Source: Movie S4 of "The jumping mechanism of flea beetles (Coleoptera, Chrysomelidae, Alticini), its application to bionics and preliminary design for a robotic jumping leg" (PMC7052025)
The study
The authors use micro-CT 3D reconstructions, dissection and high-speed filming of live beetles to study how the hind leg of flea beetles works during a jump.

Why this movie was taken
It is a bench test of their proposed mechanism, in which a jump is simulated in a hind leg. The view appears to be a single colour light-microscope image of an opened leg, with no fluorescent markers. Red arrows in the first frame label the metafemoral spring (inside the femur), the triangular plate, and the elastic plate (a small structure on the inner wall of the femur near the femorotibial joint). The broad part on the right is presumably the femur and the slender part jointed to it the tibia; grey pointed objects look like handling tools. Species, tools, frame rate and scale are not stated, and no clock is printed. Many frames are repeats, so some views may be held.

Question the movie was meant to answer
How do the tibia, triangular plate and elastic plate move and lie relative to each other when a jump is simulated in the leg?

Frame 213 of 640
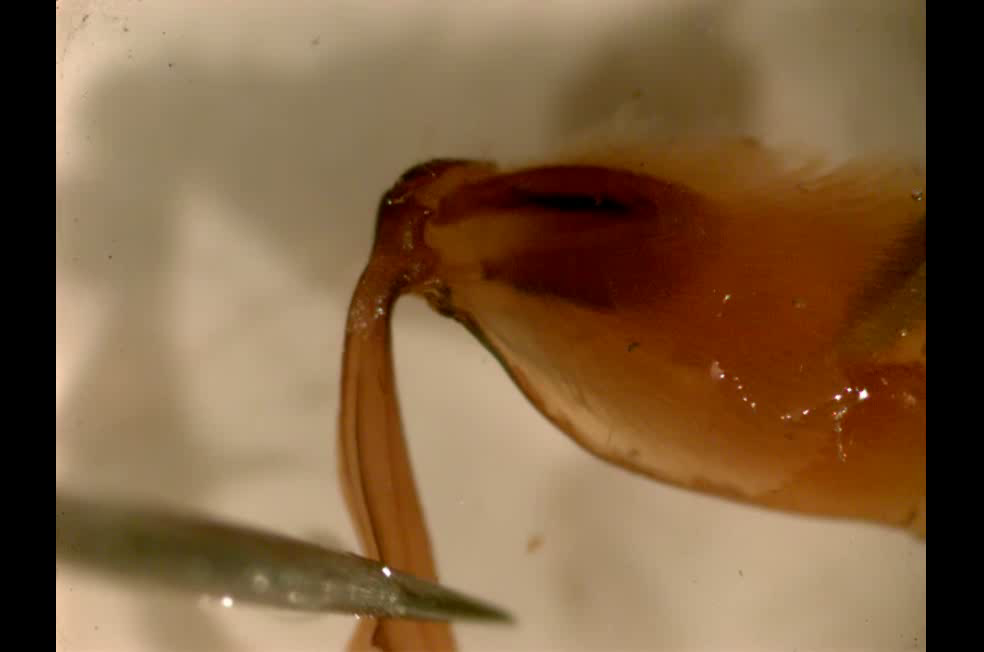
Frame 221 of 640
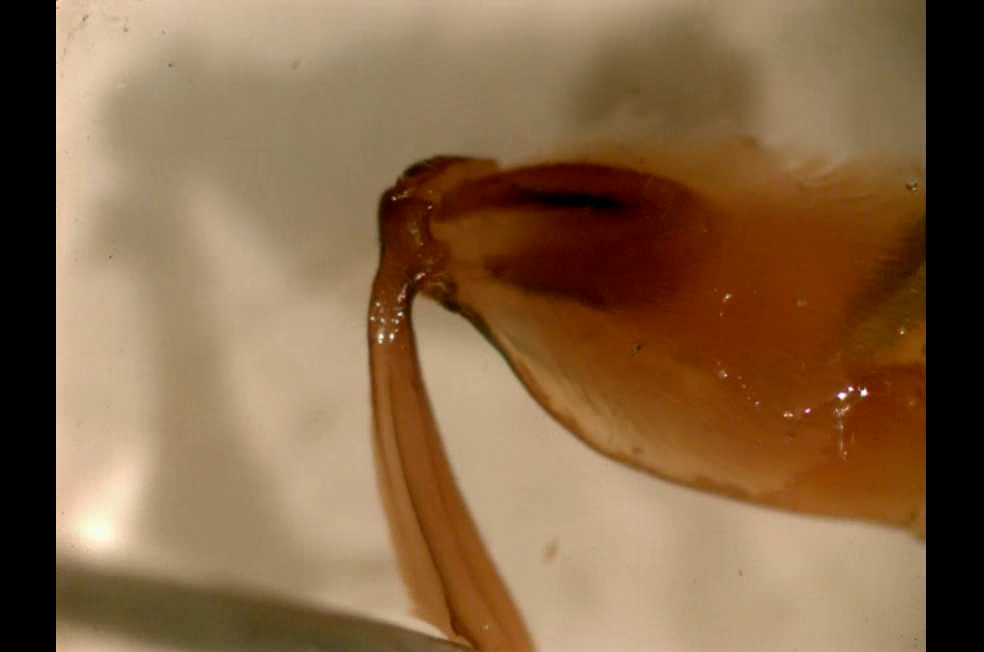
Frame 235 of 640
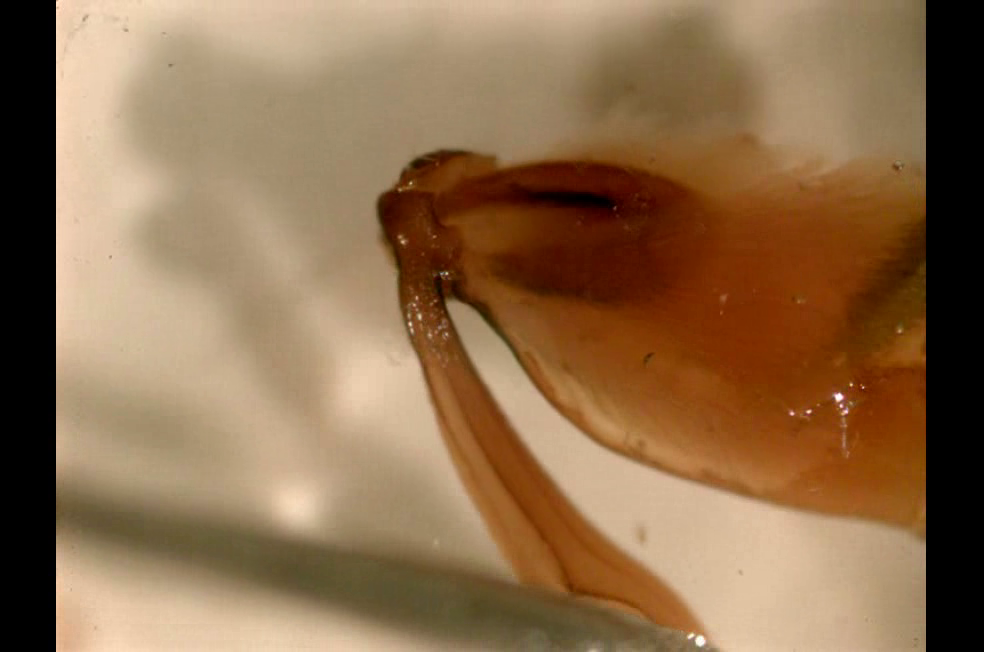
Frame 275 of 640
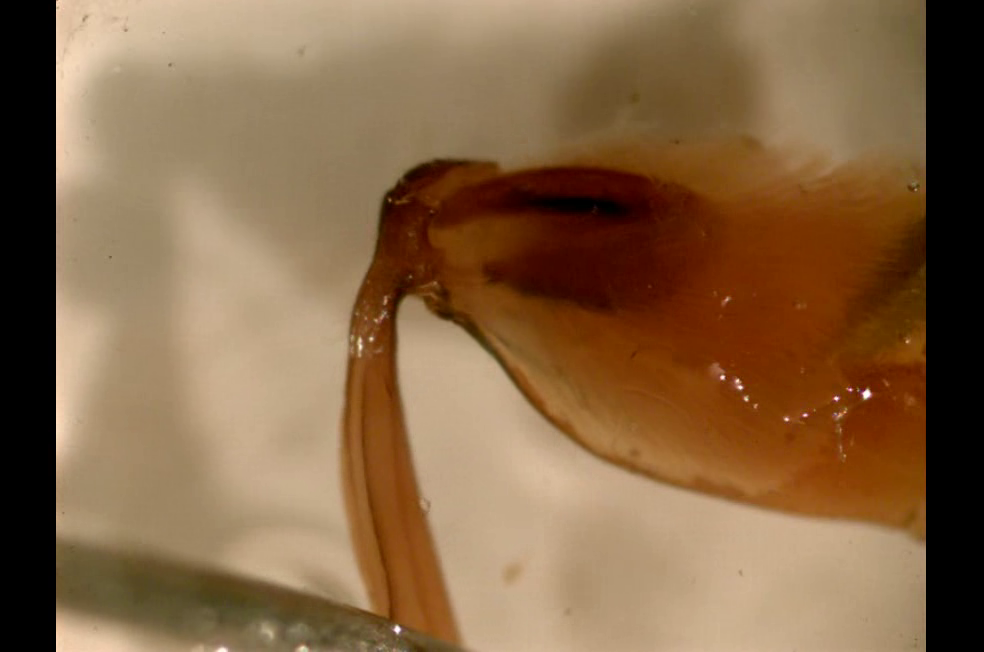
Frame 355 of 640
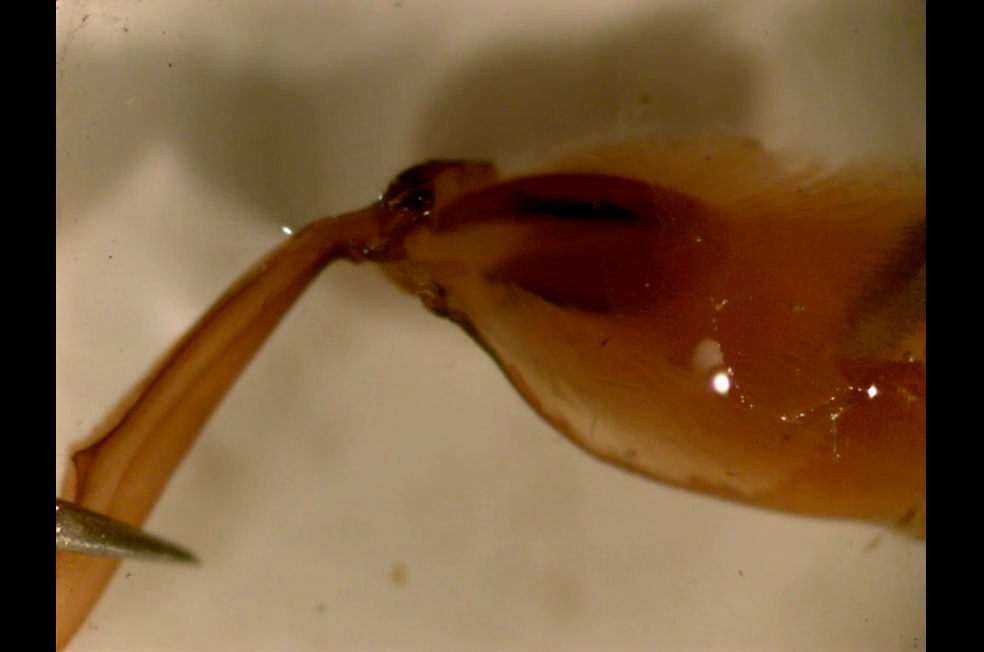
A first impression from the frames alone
The elastic plate's ridged profile seems to become a compact dark knob at wide extension and is not clearly ridged again on return. Seen: the rim body looks ridged or multi-edged during the first extensions (about 183-355). At wide opening (about 365-456) it looks like a smaller, darker rounded knob. Back near a right angle (531-566) the rim looks smoother and darker than at a roughly similar angle in 275-292. The notes follow only whether this plate is covered and whether it stays on the femur, not its own shape. Inference: the passing triangular plate or its tissue may press or fold the plate, and the change may persist after one wide swing. Deformation of this plate is central to the authors' proposal. Tilt, focus, drying or a covering fold of membrane could produce the same look, and the structure is near the limit of detail.

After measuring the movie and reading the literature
Flea-beetle knee plate switches between two looks
In one dissected flea-beetle leg pushed by hand, the small plate beside the knee switched between a ridged and a rounded look after a small opening as well as a wide one, in step with small shifts of the nearby femur rim; whether the plate changed shape or was only seen from another side is untested.

First, what is missing. No test here separates a true change of the plate's shape from a change of viewing aspect. There is one leg, one view, two cycles, and no return frame in the earlier rim position.

The flea beetle's femur carries, beside the knee, a rubbery 'elastic plate' which the authors propose catches the triangular plate before a jump. The body measured here is theirs: their outline maps onto it.

Two looks are plainly there in stabilised crops, ridged and rounded. Ridged/knob counts are 21/0 on the first opening, 6/9 on the first return, 49/40 on the second opening and 0/71 on the last return. At bearings of 110-120 the last return scores 0.93 against the knob template, while the other three strokes score 0.21-0.31. Tested blur, rotation and contrast changes do not reproduce this.

The link to wide opening fails as a requirement. After opening to a bearing of only about 119, knob similarity climbs from 0.21 to 0.93 between frames 207 and 223, and the ridged look returns by frame 275. Much of that change back was hidden behind the tibia. Darkening is partly femur-wide and separable from form.

What goes with the look is the local position of the distal femoral rim. A threshold fixed on the second opening sorts 105 of 107 frames in the other strokes; a bearing threshold sorts 34 of 107. These are dependent frames around two ridged-to-knob changes and one change back.

Several results count against calling this simple whole-femur tilt. Most measures without the distal rim predict poorly, short-step changes barely correlate, and in the overlap of rim positions 5 frames are knob and 47 ridged. One of the poor measures uses a badly tracked ventral point. The rim shift could therefore be load bending the wall, with the plate turning or folding along with it.

I put changed aspect at about 45%, reversible folding at about 40%, a lasting set from the wide swing at about 10%, and focus, light or drying alone at about 5%. The last return, 71 of 71 knob, lies wholly outside the rim positions where ridges were seen, so persistence cannot be judged.

The paper states the plate's elasticity but reports no such switch, and gives no method for S4. All six figures were viewed; none shows S4. The other three movies cannot test it. Locust knee membranes are known to fold with joint angle, so soft tissue changing its look here is ordinary in kind. A clamped femur, repeated cycles and two viewing angles would decide.

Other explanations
1. Real reversible folding or bending of the plate or covering membrane, about 40%. For: local and gradual; stroke dependent; no tested 2D warp exceeds NCC 0.74; whole-femur measures predict poorly; the paper calls the middle and apex rubber-like. Against: single view; an out-of-plane turn could do the same; it tracks rim position.
2. Lasting set or trapped fold caused by the wide swing, about 10%. For: 71/71 second-return frames knob. Against: the same look arose after a small opening and reversed (1 of 1 reversal). But the earlier rim position was never regained, so this is not excluded.
3. Focus, light or drying alone, about 5%. For: femur-wide darkening from about frame 355. Against: simulated blur and gamma keep NCC at 0.84 or above; the form at 221 comes without femur darkening. Drying may explain part of the darkness.
4. Registration or encoding error: unlikely; rim patches match at 0.91-0.97 and the looks are plain by eye.

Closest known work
PMC7052025 (source, opened) is nearest: same plate and movie, and says the plate is elastic and catches the triangular plate. Left as new: only the description, in 1 leg, of two looks that depend on stroke direction and go with rim position.
PMC12352281 (locust femur-tibia membrane, passages opened): membrane folds roll and unroll with joint angle, and one fold probably forms by contact with the tibia. Same kind of soft-joint folding; differs in insect, leg, structure and static angles.
PMC9500066 (marsh beetle jump, passages opened): flexor sclerite is pushed in and reoriented on flexion; no elastic plate.
PMC3739007 (passive insect joint forces): search abstract only, not opened.
Nadein and Betz 2016 did not come up in three searches and was not read.

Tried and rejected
Whole-femur tilt as the shown cause: my first reading; weakened, since measures without the distal rim mostly fail across strokes. Tibial bearing as sole predictor: 34/107 outside the fitted stroke. Bright-ridge energy: poor discriminator, with tibial glints. Rim-spring spacing: fails on the first return. 2D warp: best NCC 0.74. Nearest pose pairs (frames 163-171 against 219-221) still differ by 3.3-5.5 px, not a clean match. Dorsal, 'mark' and rimD points tracked poorly; the ventral point botR is also doubtful, with jumps of about 24 px, so failures of botR measures are weak evidence. Bearing failed near frames 433-449; dropped. One script failed on an unlabelled frame.

